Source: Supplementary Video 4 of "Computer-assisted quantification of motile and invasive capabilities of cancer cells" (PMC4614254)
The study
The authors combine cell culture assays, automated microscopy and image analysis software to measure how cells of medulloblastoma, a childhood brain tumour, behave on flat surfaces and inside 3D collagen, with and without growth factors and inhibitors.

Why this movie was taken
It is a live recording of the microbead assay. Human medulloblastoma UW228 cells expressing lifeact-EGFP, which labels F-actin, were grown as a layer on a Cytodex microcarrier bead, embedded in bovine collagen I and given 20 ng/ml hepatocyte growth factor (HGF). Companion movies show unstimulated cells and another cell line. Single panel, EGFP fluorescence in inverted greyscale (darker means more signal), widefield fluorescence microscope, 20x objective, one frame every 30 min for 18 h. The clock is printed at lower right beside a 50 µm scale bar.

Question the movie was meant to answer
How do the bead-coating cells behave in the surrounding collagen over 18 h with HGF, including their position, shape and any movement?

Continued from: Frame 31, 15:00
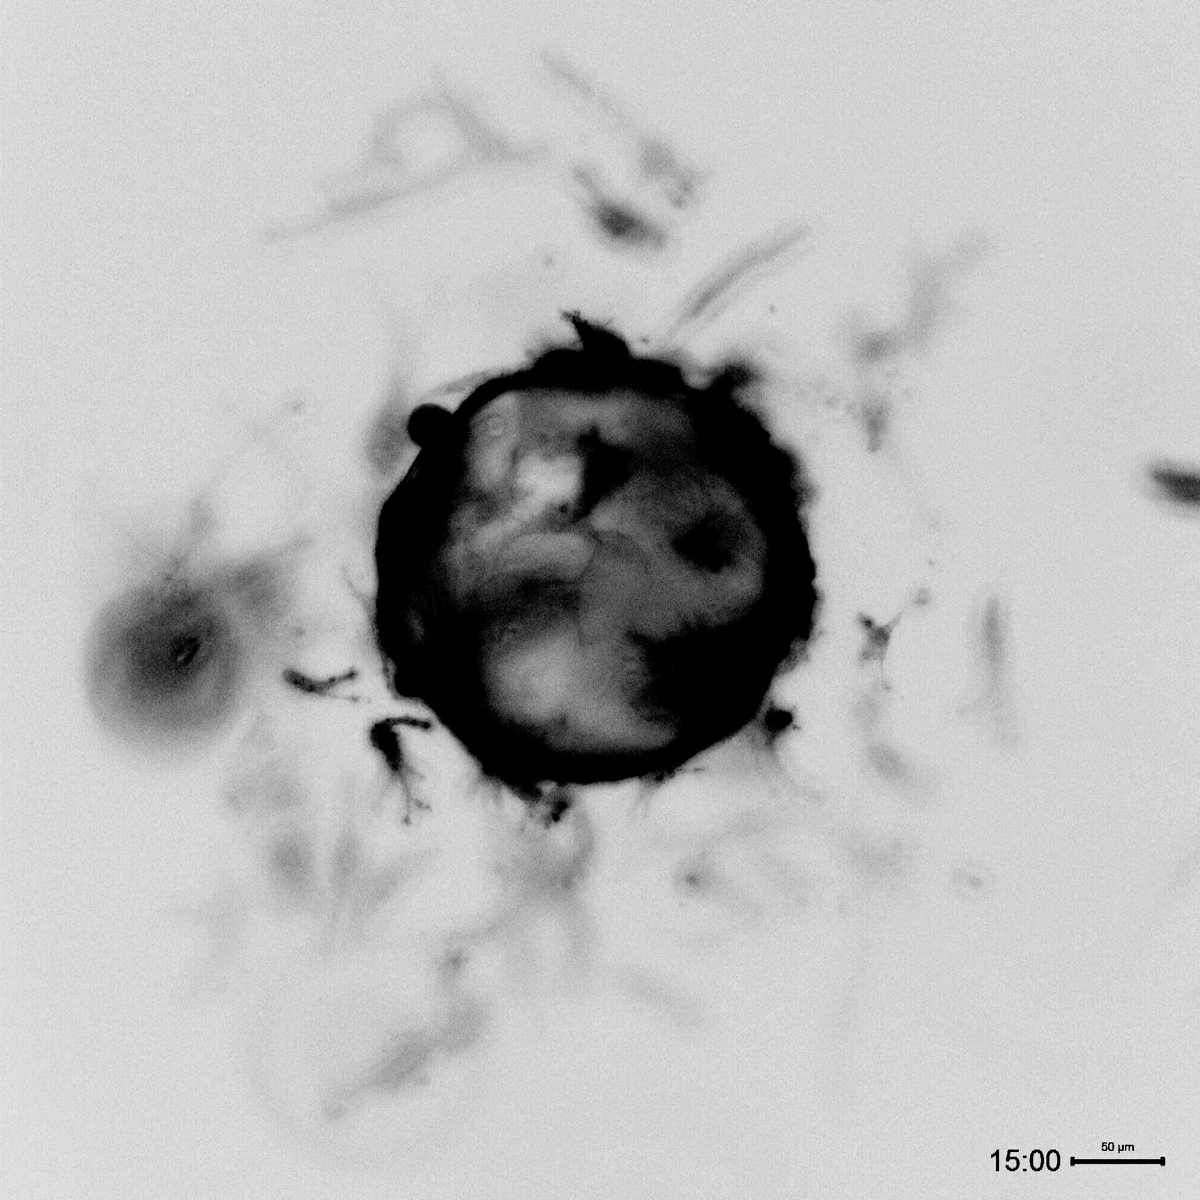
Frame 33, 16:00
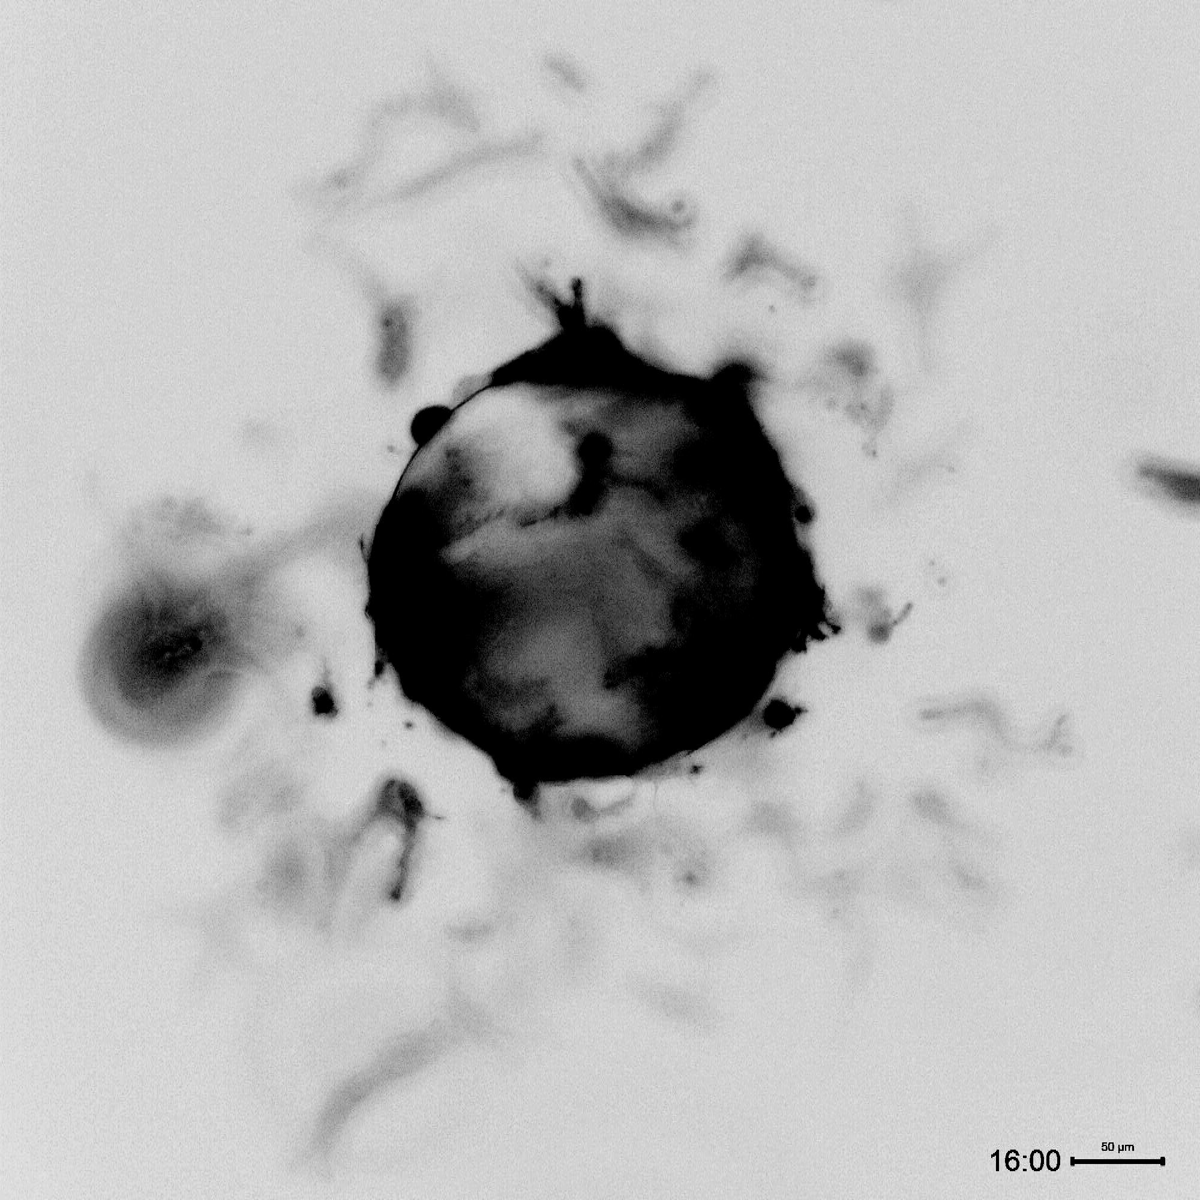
The UW228 coat is pulling open at its upper left while cells pile into a new exit at the top. The outgrowth there becomes a broad cone topped by several finger-like processes, while the upper-left rim thins to a fine line beside a widening pale area. Cells have probably crawled or been drawn away from this patch; thinning at the edge makes a focus change alone less likely.

In the gel, some cells now turn protrusion into travel. The forked lower-left cell, long inefficient, stretches its front outward by 15:30, then its body follows, shifting about 30 µm away from the bead. The right-hand cell keeps moving around the bead, about 35 µm in the hour, redrawing its processes as it goes. A blurred cell at the upper left moves roughly 45 µm, and the far spindle beneath the bead extends outward. Others reset: the straight upper spindle shortens and branches, the lower-right rim cell exchanges its fan for two short points, and the compact left cell withdraws its prongs. Probably only well-anchored fronts deliver enough traction.

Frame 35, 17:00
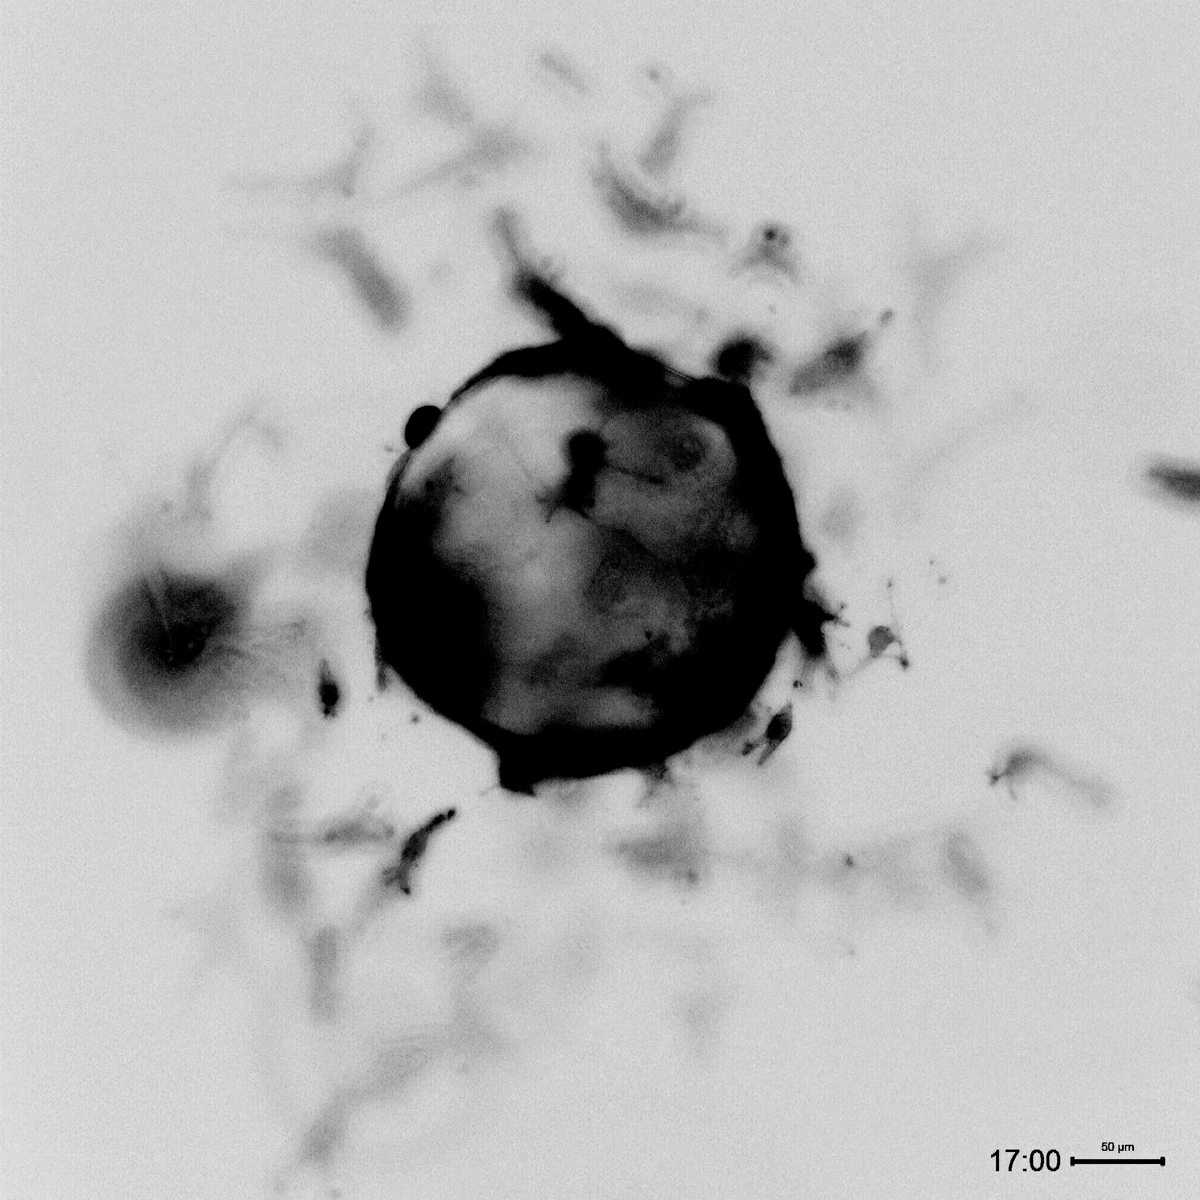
The UW228 cells at the top of the bead consolidate their exit: the cluster of fingers collapses toward one thick process by 16:30, which by 17:00 is a tapered outgrowth reaching about 80 µm from the rim, still rooted in the coat. Probably the best-anchored finger won and cell body followed, perhaps with a second cell trailing. On the right rim, small knobs become fine processes and then a thicker, fringed protrusion, repeating probe-then-body growth. At the upper right, a rounded cell stands farther out from the rim but remains attached.

In the gel, the blurred upper-left cell moves about 40 µm outward again. The right-hand cell, now beyond the lower-right rim, shifts a further 30 µm or so around the bead, so after hours of slipping its polarity is holding. The lower-left cell becomes a narrow spindle with one tip toward the bead, ending its outward run; its former side arm now looks like a separate neighbour.

The opening at the upper left holds. A narrow band of coat thickens on its rim next to the top exit, but the bead face behind stays pale, so any respreading is confined to the edge.

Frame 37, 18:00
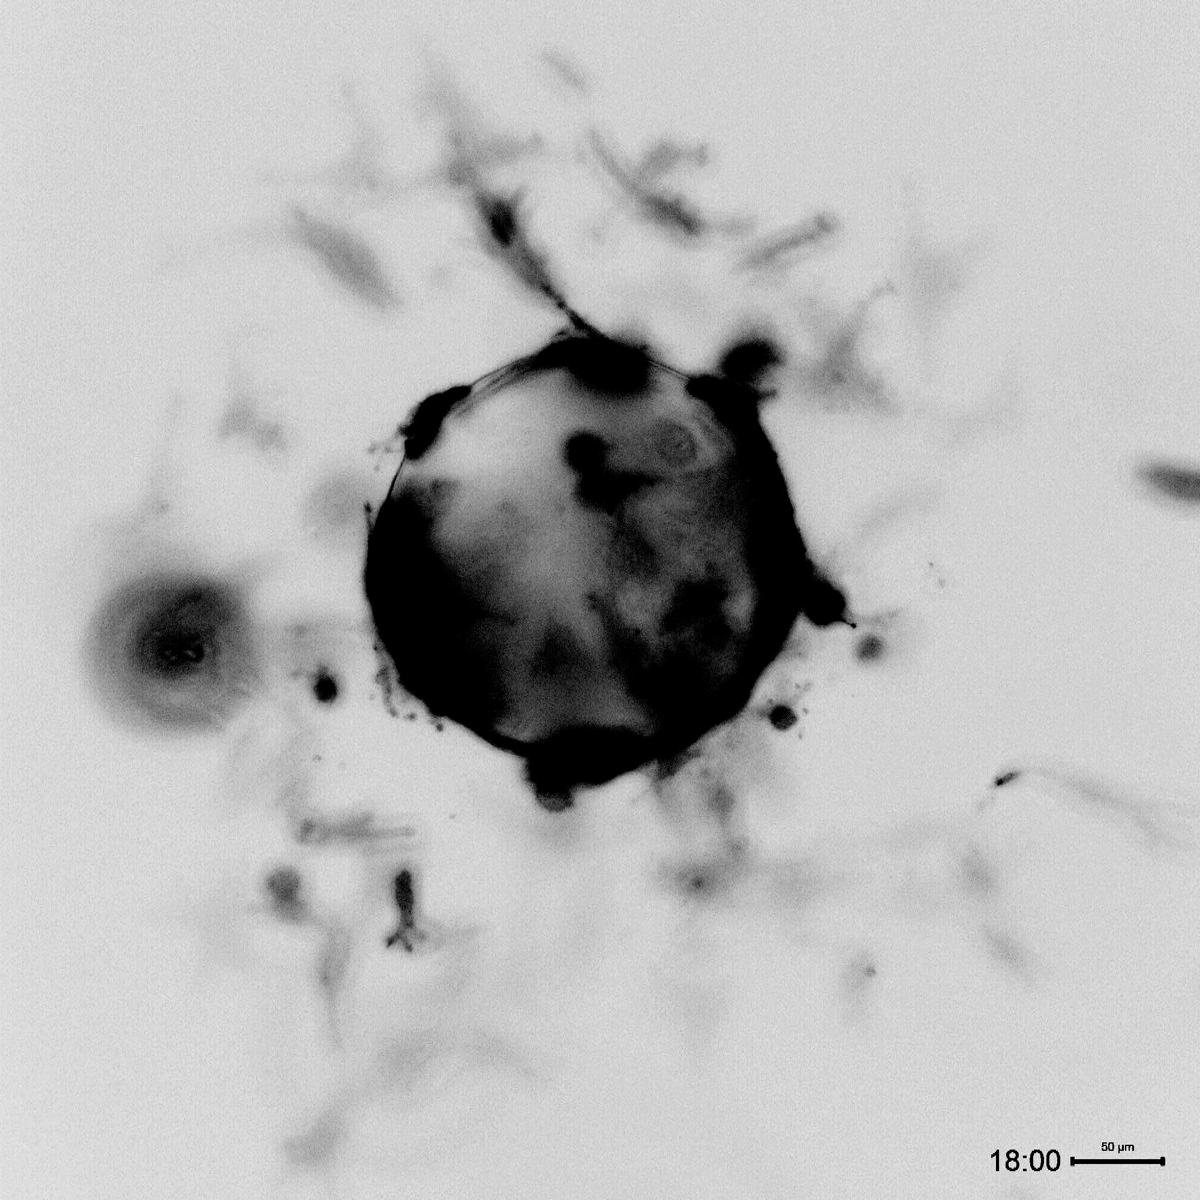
The UW228 cell at the top is completing its exit: by 17:30 its actin-rich body stands off the rim on a beaded stalk, and by 18:00 it lies about 80 µm out, trailing a thin tail to the coat. Probably the front's grip on collagen now outweighs the rear adhesions, which have yet to release. The coat it leaves stays open and looks stretched: thin strands span gaps on both sides of the top cells and at the upper left.

The right-hand cell, after circling part of the bead, stretches outward to about 100 µm with a branched front, while the lower-left cell turns its fork outward and travels about 30 µm. Other attempts fail. The right-rim protrusion forms a loop touching the small cell outside, then both withdraw, leaving a blunt stub and a rounded body. The compact left cell extends a beaded process and rounds again. Near the lower-left cell, another rounds into a sphere about 24 µm wide at 17:30 and looks two-lobed at 18:00, possibly a division, though nuclei are unlabelled.

By 18 h, cells are scattered through the gel around a still largely coated bead, mostly as individual spindles. In the companion unstimulated UW228 movie, the bead shows only a few protrusions and cells close to its rim at 18 h. That supports a role for HGF, with one bead per condition.

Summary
UW228 cells start as an adhesive coat on the bead. To invade, they must extend actin protrusions, anchor them in collagen, pull with actomyosin and release the rear; only the F-actin is labelled here. Until about 02:30 most of them rearranged on the bead, where loose flaps smoothed, cells crawled over its face and the pale centre filled in, almost closing by 07:00. Entry into the gel was clear by 04:30–05:00, when a forked process at the rim became a separate spindle. From 06:00 to 09:00, branched probes at several sites gave way to single dominant processes, and cells detached as individuals. From 09:00 to 10:30 gaps opened in the coat. Cells dispersed but often branched, reversed or rounded without advancing; others travelled 30–60 µm in an hour. From 14:30 a new exit developed at the top beside a lasting opening at the upper left, ending at 18:00 with a cell about 80 µm out and still tethered. By then many spindles surrounded a bead that was still largely coated. Probably only firmly anchored fronts produced enough traction to carry the body forward.

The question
The movie answers this well for behaviour. With HGF these cells change from a bead-bound coat (00) to scattered, mostly individual spindles (12:00, 15:00, 18:00), with entry visible by 05:00. Their shapes cycle among branched, elongated and rounded, and their movement is intermittent and reversible. The 07:00–08:30 and 16:00–18:00 frames best show departures. The companion unstimulated UW228 movie differs sharply: its coat stays closed until late, no cell is evident in the gel through the first 8 h, and at 18 h only a few protrusions and cells lie close to the rim, with roughly 30-fold less new signal outside the bead. This fits published HGF-driven dissemination of medulloblastoma cells from microbeads (PMC4302160) and HGF-induced collagen invasion by UW228 cells (PMC5955425). It remains one bead per condition, and the beads differ in starting coat, focus and display. Numbers and distances are uncertain because many cells are blurred above or below focus. Some cells may come from other sources, since the body below the bead and one at the margin of the field were already in the gel at 00 and blurred sphere-like objects lie nearby.

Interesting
1. Cells leave repeatedly near the top of the bead (07:30–09:30, about 14:00, and 15:00–18:00). Early cells may align or digest collagen, leaving tracks for followers. However, exits at the left and bottom were also common, with the left side richest in cells at 10:00, so the top may simply be in better focus. Confidence is low. Imaging fibres by reflectance in 3D, with and without protease inhibitors, would test it.

2. Thin, straight strands span gaps in the coat at the left rim (12:00) and upper left and top (18:00). They could be tensed cell-cell links or stretched cell edges, with departing cells pulling on neighbours. The strands are clear, but their tension is a guess. Laser cutting and recoil, plus cadherin staining, would test it.

3. Protrusion and travel are uncoupled: the right-hand cell extended, reversed and contracted from 09:00 to 14:00 with little net advance, then moved nearly 90 µm around the bead by 17:00 and stretched outward to about 100 µm by 18:00. Adhesion could have been limiting at first, or local matrix pores could have blocked the nucleus until a passable path was found. I am confident of the behaviour but not the cause. Imaging labelled adhesions and nuclei in gels of different pore size would separate these.

